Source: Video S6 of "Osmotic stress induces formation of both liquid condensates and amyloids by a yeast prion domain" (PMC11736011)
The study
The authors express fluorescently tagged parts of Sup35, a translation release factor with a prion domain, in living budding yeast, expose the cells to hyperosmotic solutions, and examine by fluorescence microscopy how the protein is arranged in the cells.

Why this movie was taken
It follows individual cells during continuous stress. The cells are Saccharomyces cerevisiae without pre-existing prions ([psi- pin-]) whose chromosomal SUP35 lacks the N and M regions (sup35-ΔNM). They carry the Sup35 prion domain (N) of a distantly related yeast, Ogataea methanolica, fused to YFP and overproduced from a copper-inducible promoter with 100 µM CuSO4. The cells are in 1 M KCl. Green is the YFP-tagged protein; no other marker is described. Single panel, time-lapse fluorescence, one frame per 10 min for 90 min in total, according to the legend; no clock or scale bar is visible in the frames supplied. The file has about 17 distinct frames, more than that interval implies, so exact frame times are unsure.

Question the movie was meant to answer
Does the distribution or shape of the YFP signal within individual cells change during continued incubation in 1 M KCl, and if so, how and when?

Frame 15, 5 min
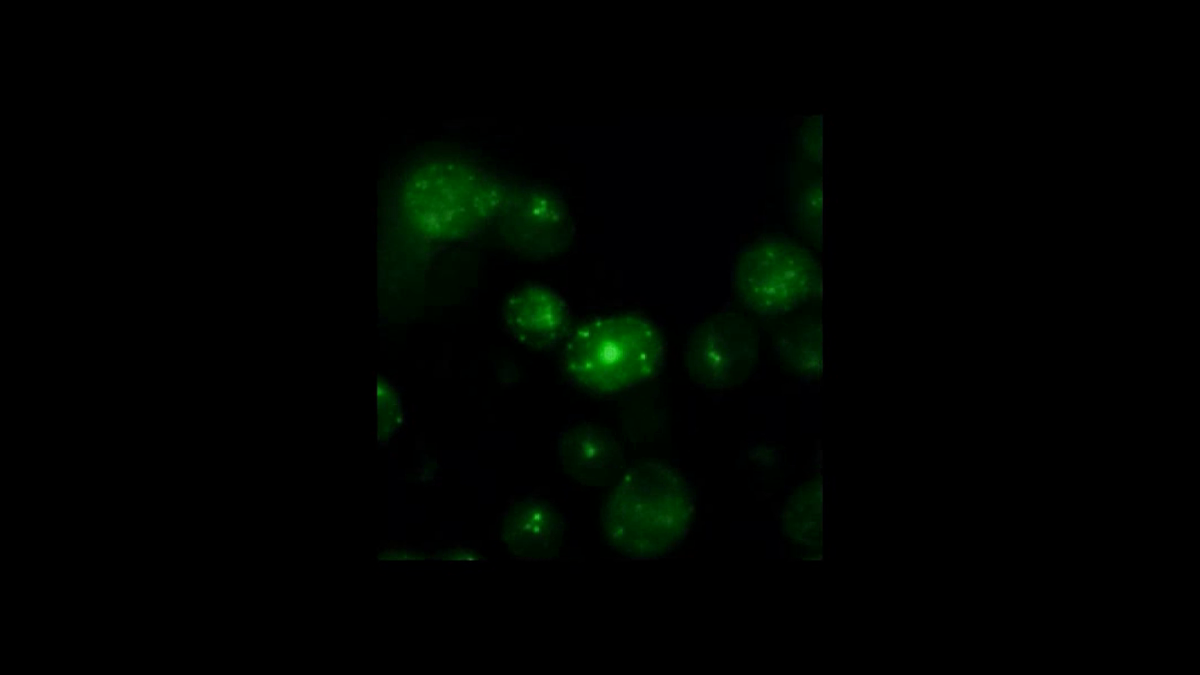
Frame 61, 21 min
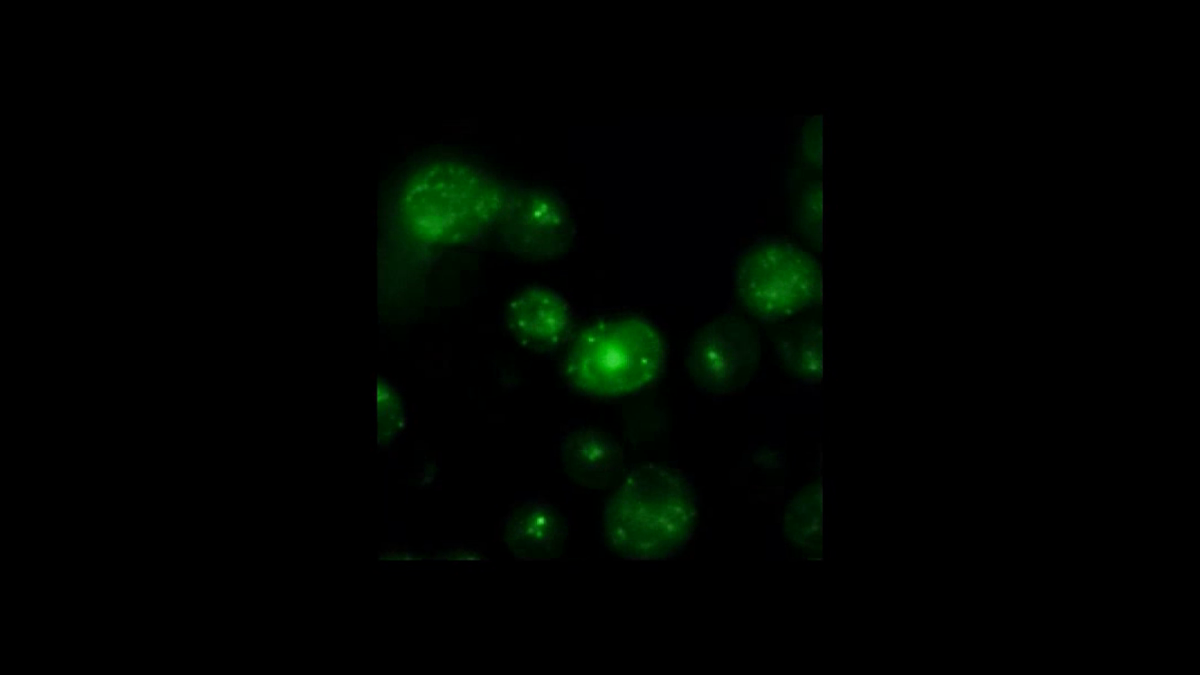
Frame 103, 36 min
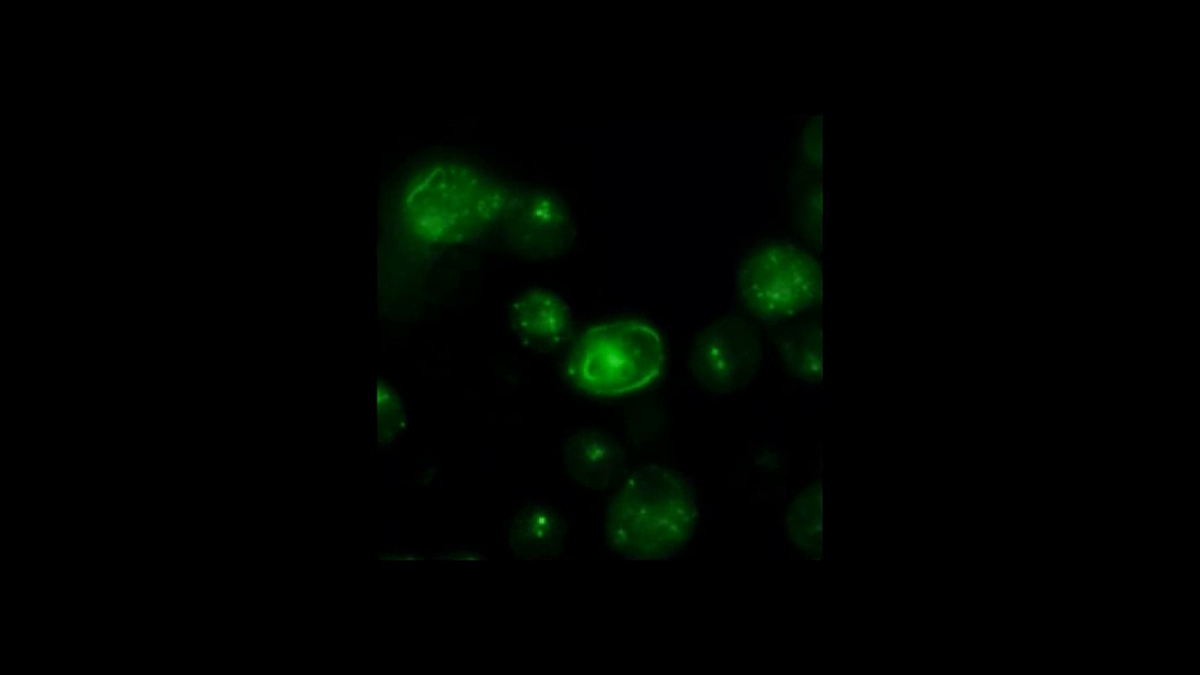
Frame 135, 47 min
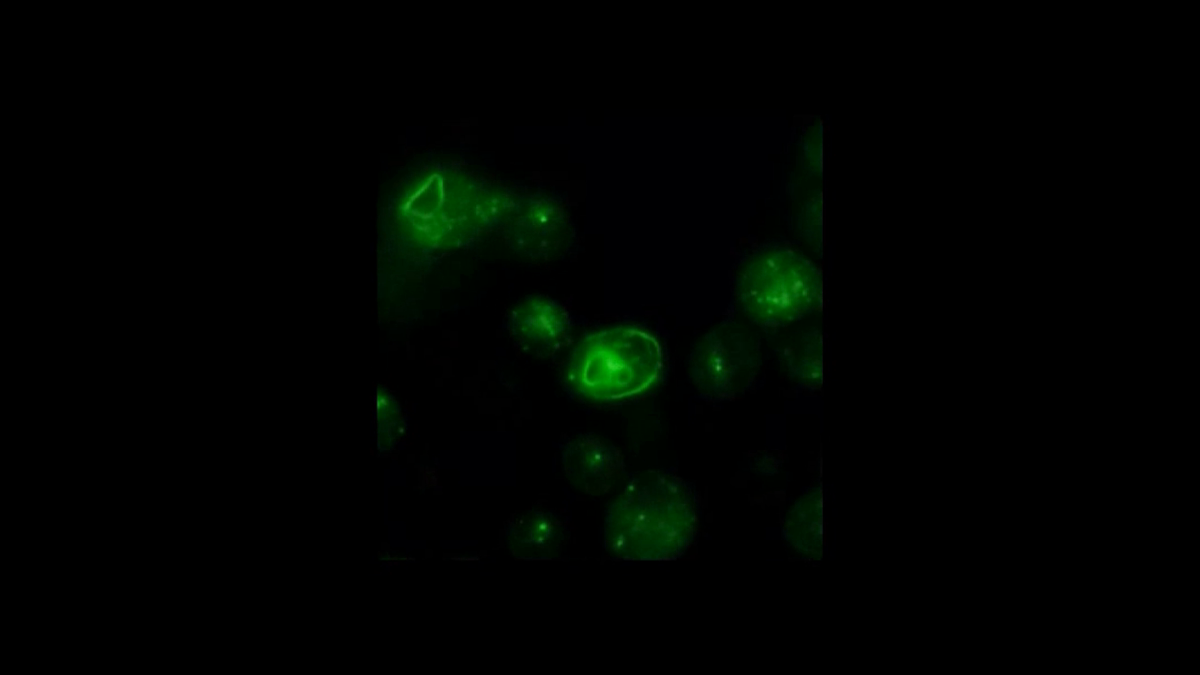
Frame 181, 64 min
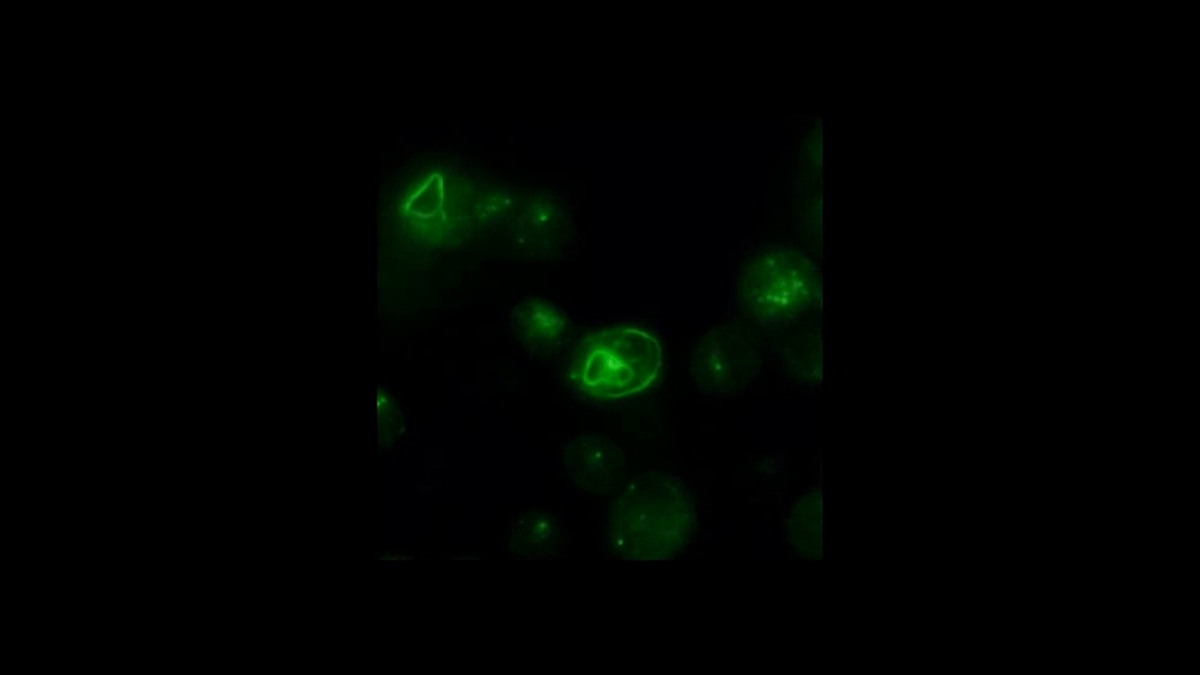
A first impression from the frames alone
A large compact N-YFP body loses its core in the same step that a ringed fibre mass and peripheral strands appear. Seen: the body is compact and brightest from 0 to 20 min, and a short arc lies beside it at 20 min. At 30 min a thick loop sits there, strands run under the periphery, most foci are gone and the body is irregular. A second small ring is clear by 50 min. The notes record nearly unchanged total signal across the step. Inference: the body could be a condensate on whose surface fibres nucleate, or only a reservoir that drains as fibres grow elsewhere. The arc beginning at its edge favours the surface. No other cell has such a body, and the other early converter formed fibres without one, so a large body is not required.

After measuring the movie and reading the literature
Large prion-protein body persists while fibres form nearby
In one salt-stressed yeast cell, a large bright blob of prion protein becomes irregular in the same ten-minute step in which fibre loops and edge strands appear, but most of its light stays, the cause is untested, and the source paper already shows similar blobs turning into fibres.

The decisive tests for cause (photoconversion or FRAP of the body, sub-minute 3D imaging, nuclear and vacuolar markers) cannot be run on this file. What follows is one cell in one plane.

Yeast cells overproducing the O. methanolica Sup35 prion domain hold it in round condensates and later, in salt, form fibres. The central cell of Video S6 also has one large round body. The file holds ten images, 10 min apart. The body is brightest at 0-20 min; an arc is present at 20 min; at 30 min there is a loop, strands under the cell edge and an irregular body; a second ring is clear by 50 min. The change is abrupt (image correlation 0.859, against 0.90-0.92 before and at least 0.956 after), and cell light is constant to 0.6%. Neighbours' fine texture does not fall, so focus does not explain it.

Two parts of the first reading do not hold. The body does not clearly lose its core: it dims about 5% and its share of cell light falls from 18.4% to 16.8%, but changes of 1.4-2.0 points occur in other intervals, so this is not firmly above variation. It remains the brightest spot to 90 min. Near-ceiling pixels could hide a larger loss. And the arc does not sit at the body's visible edge: in 9 of 11 rows it is 13-17 px outside, beyond a trough. In the top two rows it cannot be separated, so a link to the body is not excluded. A small focus was nearby at 0 and 10 min, but 4-6 px from the arc and not tracked. The other interior dims more convincingly (83 to 66), consistent with fibres drawing on dispersed protein; this is inference.

Surface nucleation, start at a small focus, and a body that is really the nucleus all remain open. A large body is not required: the other early S6 converter and cells in 3 of 3 other time courses make fibres without one.

The source paper reports the conversion (44 of 87 cells), and its Fig. S4B shows large compact bodies becoming irregular or ring-like fibres in 2 displayed unstressed cells. Earlier work in [PIN+] cells shows rings growing from a small focus; interface nucleation is known in vitro for another protein. So the event is the paper's own phenomenon. What is left is a weak, single-cell hint that the first visible fibre lies apart from the large body.

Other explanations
1. Fibres start on the body surface: about 0.2. For: loop and second ring later adjoin the body; arc's upper end unresolved; interface nucleation known in vitro. Against: visible arc 13-17 px outside the half-height edge in 9 of 11 rows.

2. Fibre starts at a small focus and the body is a bystander or reservoir: about 0.25 (overlaps the best account). For: a bright focus at (74,41) and (72,39) at 0 and 10 min, no longer detected at 20 min when the arc is present. Against: the arc is centred at x=35, 4-6 px from the focus column, and spans rows 62-78 rather than only the focus rows; focus not tracked; n=1; body drain not shown above variation.

3. The body is the nucleus or nuclear protein, loops wrapping nucleus or vacuole: about 0.2. For: single, round, 21-26 px wide (from a check profiles) in a cell about 90 px long, stays in place. Against: similar bodies are treated as condensates in Fig. 1A and S4B, off-centre in S4B. Not excluded.

4. Focus, bleaching or display artefact: under 0.05 for fibre appearance (persists for 7 images; neighbour texture steady). For the body dimming alone, about 0.4, because it is no bigger than other frame-to-frame changes.

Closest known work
Nearest: PMC11736011 (source, opened), Fig. S4B: large compact N_Om and NM_Om bodies turn into irregular or ring fibres; unstressed, stills only, no start-site measurement. What is left as new is only one more cell, in salt, with small foci present as well, and the position of its first visible arc.

PMC4287349 (passages opened): in [PIN+] cells lines and rings grow from one perivacuolar Sup35 dot, other dots vanish. Differs: [PIN+], S. cerevisiae protein, no salt.

PMC5427932 (passages opened): 4D imaging, small early focus grows both ways into a ring, or several foci into lines. Differs: [PIN+], no salt.

PMC10533390 (passages opened): hnRNPA1 fibrils promoted at droplet interface, in vitro.

PMC13566377 (passages opened): Sup35 deletions; nothing found on body-to-fibre fate.

PMC13452493 (not opened): review on bulk and interface fibril formation.

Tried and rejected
Claim that the body supplies about a third of the fibre light: withdrawn, body share varies by 1.4-2.0 points in other intervals. Firm core loss: not supported. Arc exactly on the old focus: weakened, 4-6 px offset. Automatic focus count: marks strands too. Broad-blob detector for 'no other cell has such a body': uninformative; by eye none in S6. Upper-left converter's start site: the strongest local spot at 0-30 min did not identify a start site; its broad bright patch stays near (223,431) while the strand at 30 min peaks at (187,420), which suggests a start away from that patch in 1 cell but was not tested further. S8's diffuse haze: not counted as a repeat. Micrometre calibration not attempted.

